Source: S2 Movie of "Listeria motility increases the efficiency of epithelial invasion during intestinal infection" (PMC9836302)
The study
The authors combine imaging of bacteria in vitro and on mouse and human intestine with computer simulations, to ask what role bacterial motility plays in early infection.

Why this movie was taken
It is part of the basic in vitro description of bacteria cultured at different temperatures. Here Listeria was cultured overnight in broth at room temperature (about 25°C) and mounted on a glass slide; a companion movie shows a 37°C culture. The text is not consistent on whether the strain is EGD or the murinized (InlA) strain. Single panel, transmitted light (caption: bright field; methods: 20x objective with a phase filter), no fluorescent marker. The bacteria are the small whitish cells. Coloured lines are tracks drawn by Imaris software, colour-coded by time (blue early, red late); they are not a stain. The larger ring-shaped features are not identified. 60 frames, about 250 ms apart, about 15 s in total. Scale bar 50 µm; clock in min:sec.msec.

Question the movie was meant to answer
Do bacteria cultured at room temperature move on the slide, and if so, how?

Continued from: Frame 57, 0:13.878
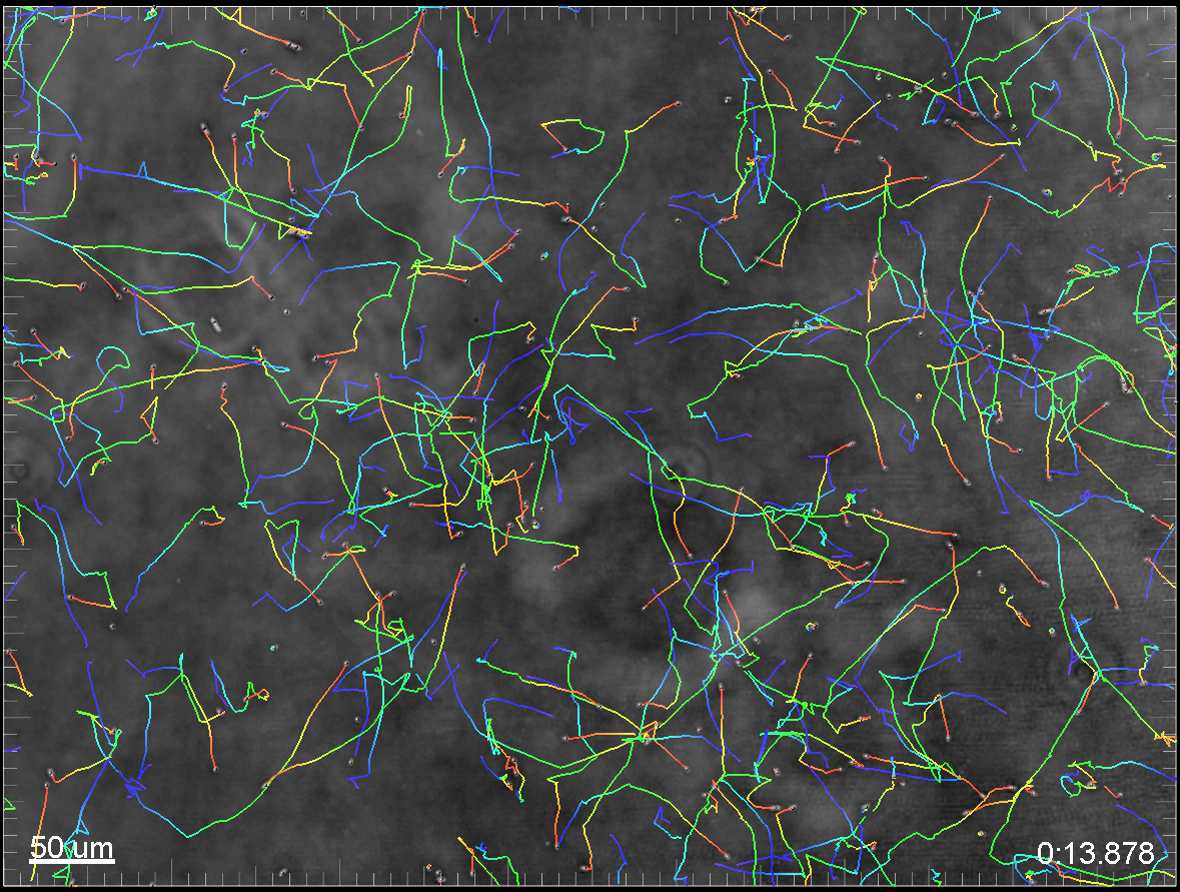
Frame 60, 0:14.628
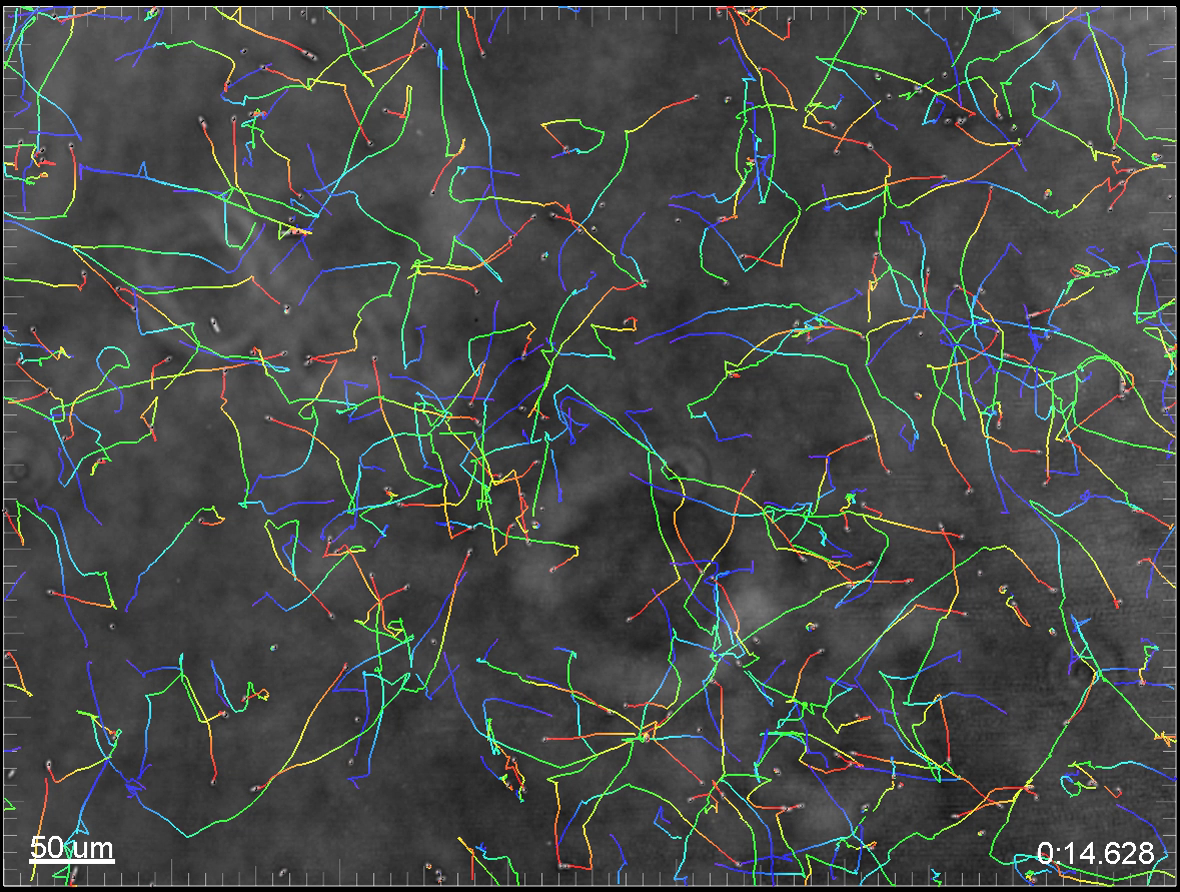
The Listeria are still running and turning as the movie ends, with no sign of slowing over nearly 15 s. In this last 0.75 s, a rod below the large ring and an elongated body near the top each added about 12 µm, still about 16 µm/s.

Arrest remains a matter for individual cells. Of two rods following almost the same path in the upper middle, one ran on about 11 µm while its neighbour barely moved, so a local current or falling energy supply cannot easily explain the stop. The elongated body near the upper-left ring stays stalled, and the long still body has not moved.

The movie's answer is that most cells from this room-temperature culture swim in runs broken by reorientation, with brief arrests. Flagella are the probable engine, but showing that they are required, or that temperature controls them, needs a flagellin mutant and the 37°C companion.

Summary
The *Listeria* from this room-temperature culture behave as self-propelled random walkers. In other work, growth in the cool relieves MogR repression (PMC3150276), and ion-driven motors turn a few flagella spread over the body. Neither filaments nor motors are visible here. At 0:00 about two hundred cells, mostly single rods, lie dispersed in the liquid. By 0:01.9 half have moved more than about 11 µm and the fastest tenth 27 µm or more, on unrelated headings. By 0:03.9-0:05.9 fairly straight runs are broken by sharp turns, probably tumbles from motor reversal, with some cells doubling back. One elongated body instead stops and backs along its own axis. At 0:07.9-0:09.9 some cells hold their heading for tens of micrometres while others re-explore one patch, and a bent chain that had only pivoted swims off. Throughout, about one swimmer in six pauses for a second or more while neighbours keep pace, so arrest belongs to individual cells; one long body stalls at about 0:11.1. Running cells still average about 13 µm/s at 0:14.6, with fast ones near 16, so energy supply has not visibly failed. About a fifth of the cells, including one long body, never travel. Swimming spreads the movers hundreds of times faster than Brownian motion would.

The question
Yes: about three-quarters of these cells travel, by active swimming in runs broken by reorientation and occasional arrest. The movie answers clearly that they swim. The frames at 0:01.9 and 0:03.9 show displacements too large for Brownian motion, and the opposite headings of neighbours rule out flow as the cause. From about 0:04 swimmers share a slight bias, and those heading that way go about 1 µm/s faster than average, which probably reflects slow drift of the liquid. How they swim is answered partly. The frames from 0:03.9 to 0:14.6 support run-and-tumble, but 250 ms sampling, a flat view and possible track swaps where paths cross leave individual turns uncertain. In the companion 37°C movie almost no cell moves 5 µm in 2 s, which fits temperature control of flagella; those cells move even less than Brownian motion predicts, so many are probably stuck to the glass as well. In another companion movie with strain 10403, flagellin-mutant cells grown at room temperature do not swim while their parent does, so flagella are the likely engine here too. Relevance to infection is not tested.

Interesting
1. Elongated bodies, probably undivided cells or short chains, swim at 12-16 µm/s, as fast as quick single rods, and two of them reversed with little or no turning of the body. In *E. coli*, lengthening changes run-and-tumble to run-and-stop or reverse (PMC5435708). I am confident of the movements, less of the cause, since another long body did swing round. Flagellar and membrane staining with fast imaging would show cell number and bundles.

2. One elongated body travelled for about 11 s, then stalled beside a motionless rod, while a bent chain pivoted for over 7 s, swam, then was held again. Transient contact with the glass or a neighbour, prolonged tumbling or swimming in depth could each explain such arrests. The arrests are fairly certain, the cause is not. Three-dimensional tracking, passivated glass and non-tumbling *cheY* mutants would separate these.

3. Cells differ in persistence: one ran nearly straight for about 90 µm, while others turned repeatedly in place. Unequal chemotaxis signalling could spread the population between local search and dispersal, but chance may suffice over 15 s. I am moderately sure of the difference. Minutes-long tracking of single cells, with a CheY reporter, would test whether it lasts.

